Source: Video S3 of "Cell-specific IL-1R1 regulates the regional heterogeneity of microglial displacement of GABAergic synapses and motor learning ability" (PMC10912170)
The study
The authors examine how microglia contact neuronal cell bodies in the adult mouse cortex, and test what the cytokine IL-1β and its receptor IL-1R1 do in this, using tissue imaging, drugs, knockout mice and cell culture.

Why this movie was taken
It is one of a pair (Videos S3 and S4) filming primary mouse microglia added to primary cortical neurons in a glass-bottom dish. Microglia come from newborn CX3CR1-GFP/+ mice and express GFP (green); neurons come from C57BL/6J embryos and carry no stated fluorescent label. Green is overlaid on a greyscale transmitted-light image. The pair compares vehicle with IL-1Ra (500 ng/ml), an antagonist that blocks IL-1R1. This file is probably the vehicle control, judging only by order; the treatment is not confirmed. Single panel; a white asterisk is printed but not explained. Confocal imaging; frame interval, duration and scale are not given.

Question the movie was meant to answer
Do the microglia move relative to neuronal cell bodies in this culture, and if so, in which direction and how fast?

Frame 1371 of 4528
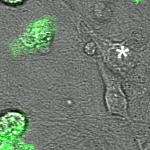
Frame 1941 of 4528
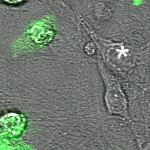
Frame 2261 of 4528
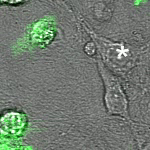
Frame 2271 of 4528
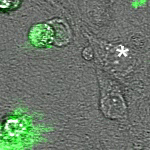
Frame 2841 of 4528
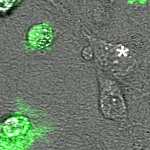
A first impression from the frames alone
Ruffles on the stationary microglia may travel round the perimeter in one rotational sense, as two roughly opposed arms late in the movie. The notes treat the ruffles as lips that switch sides at random. In order, the frames suggest a pattern. Before the break the pale lip is on the lower flank (1163-1371), then the upper flank away from the asterisked soma (1550-1679), then facing the soma (2261). After the break the soma-facing lobe retracts, and folds sit on the lower and far flanks (2971-3411), climb the far flank (3487-3746), reach the top (3875-4133) and turn to the soma side (4262-4391). Meanwhile a second projection runs from the lower soma side (3617-3875) to the bottom (3981) to the lower far side (4262-4521). Both arms fit a clockwise sense as displayed. Travelling actin waves and circulating blebs or ruffles are known in other cell types. If one runs here (inference), soma-facing protrusions would be a passing phase of an internal oscillator and not a response to the neuron. Sampling is sparse, so the direction could be aliased, and the top fold at 4521 lies no further round than at 4391.

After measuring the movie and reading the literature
Microglial ruffles shift sideways but do not circulate
One nearly stationary cultured microglial cell raises thin membrane folds on different sides; in nine tracked stretches, one drifted clockwise, four counterclockwise and four showed no clear drift, so the folds do not form one steadily circulating wave.

Limits first. This is one cell with about ten events, no time scale and no actin label. The test for travel between sectors would have found arms moving at 10 degrees per 100 frames but misses 5. A test of handedness over many cells, and LifeAct imaging, cannot be done here.

The folds the first reader saw are real. A microglial cell that barely translates throws out thin, GFP-poor folds on every side, far above background. Drift is under a pixel and the one splice was respected. Most positions in the reader's list are right.

What fails is joining them into circulating arms. The first arm needs the left fold to climb to the top, but the top fold appears while the left one is at its strongest, and both stand together from about 3745 to 3889. The second arm needs a fold to pass along the bottom. The lower-soma loop leans that way late in its life, but the bottom sector stays flat and low, and the late lower-left fold grows where it first appears.

Folds do move sideways. Of nine non-overlapping stretches in the second clip, one drifts clockwise (the late top fold), four counterclockwise, mostly slowly, and four show no clear drift; one of the counterclockwise ones reverses under one of five settings. In the first clip the upper lip drifts clockwise and the lower lip stays put. Several measures lean against this reading: the net asymmetry is clockwise in nearly every setting and in both clips, and the best-defined large drift is clockwise. That lean does not exceed a shuffle of sectors (p = 0.35-0.90), a test that does not address drift within a sector. A weak handed relay therefore remains open.

In the companion film one long fold swings clockwise from upper right to lower right and curls back onto the body, after a change in the other direction. Partial sweeping is not peculiar to the stationary cell, and neither film shows a full circuit.

The source passages found treat these films only as whole-cell movement. None of its six main figures shows the co-culture; Fig. S4 was not available. Ruffles of cultured microglia that travel along the edge and fold back are described in PMC6705860, and rotating dorsal ruffles in fibroblasts in PMC4289068.

The best account is ordinary peripheral ruffling with short swings in both senses (about 80%). An internal oscillator has no support here, and lack of rotation is no evidence for a neuronal cue.

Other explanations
1. One or two circulating waves of one sense (the reader's). For: order left, top, soma side; clockwise net lean. Against: next fold starts before the last has gone, nothing crosses the bottom, 4 of 9 stretches counterclockwise, p 0.35-0.90. About 5%.
2. Weak handed relay: new folds tend to start clockwise of old ones. For: the left-top-soma order, the clockwise lean. Against: lower-soma and lower-left folds do not fit; about ten events, one cell. Not testable here; about 10%.
3. Drift, splice or focus artefact. Against: drift under 1 px, signal far above background. About 2%; the order across the cut cannot be used.
4. Folds directed at the neuron. Folds occur on all sides, including far from the marked soma; one cell cannot decide. Absence of rotation does not argue for a cue. About 3%.

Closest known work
PMC6705860 (opened by keyword passages): crawling primary rat microglia with peripheral ruffles (period about 6 s) on part of the leading edge. Its introduction says ruffles "travel around the cell periphery, sometimes, fold back onto itself"; in confined cells they "do not travel back and forth along the leading front". Same: cultured microglia, local ruffles, sideways travel, folding back. Differs: rat, crawling, no neurons, timed imaging; no full perimeter rotation in the passages read. Left as new: only that a barely moving mouse microglial cell beside neurons does it too.
PMC4289068 (opened by keyword passages): fibroblast circular dorsal ruffles, rarely as spirals, one turn in 5-10 minutes. True rotation exists, but of dorsal ruffles in another cell type.
PMC11507850 (not opened, abstract): ruffle review.

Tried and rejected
Fixed annulus in clip 1 cut into the elongated body; replaced by a contour-following map. Thresholds 8-10 merged folds and gave a spurious +10 to +13 drift. Threshold-13 slopes were partly unstable and were replaced by windowed tracking. Peak cross-correlation shift was uninformative. The first power test used synthetic data only; repeated by injection into the real map, with weaker power at slow rates. One script failed and was rerun. In S4 a bright round body below the cell gives a constant band at 255-270 deg that limits its score.

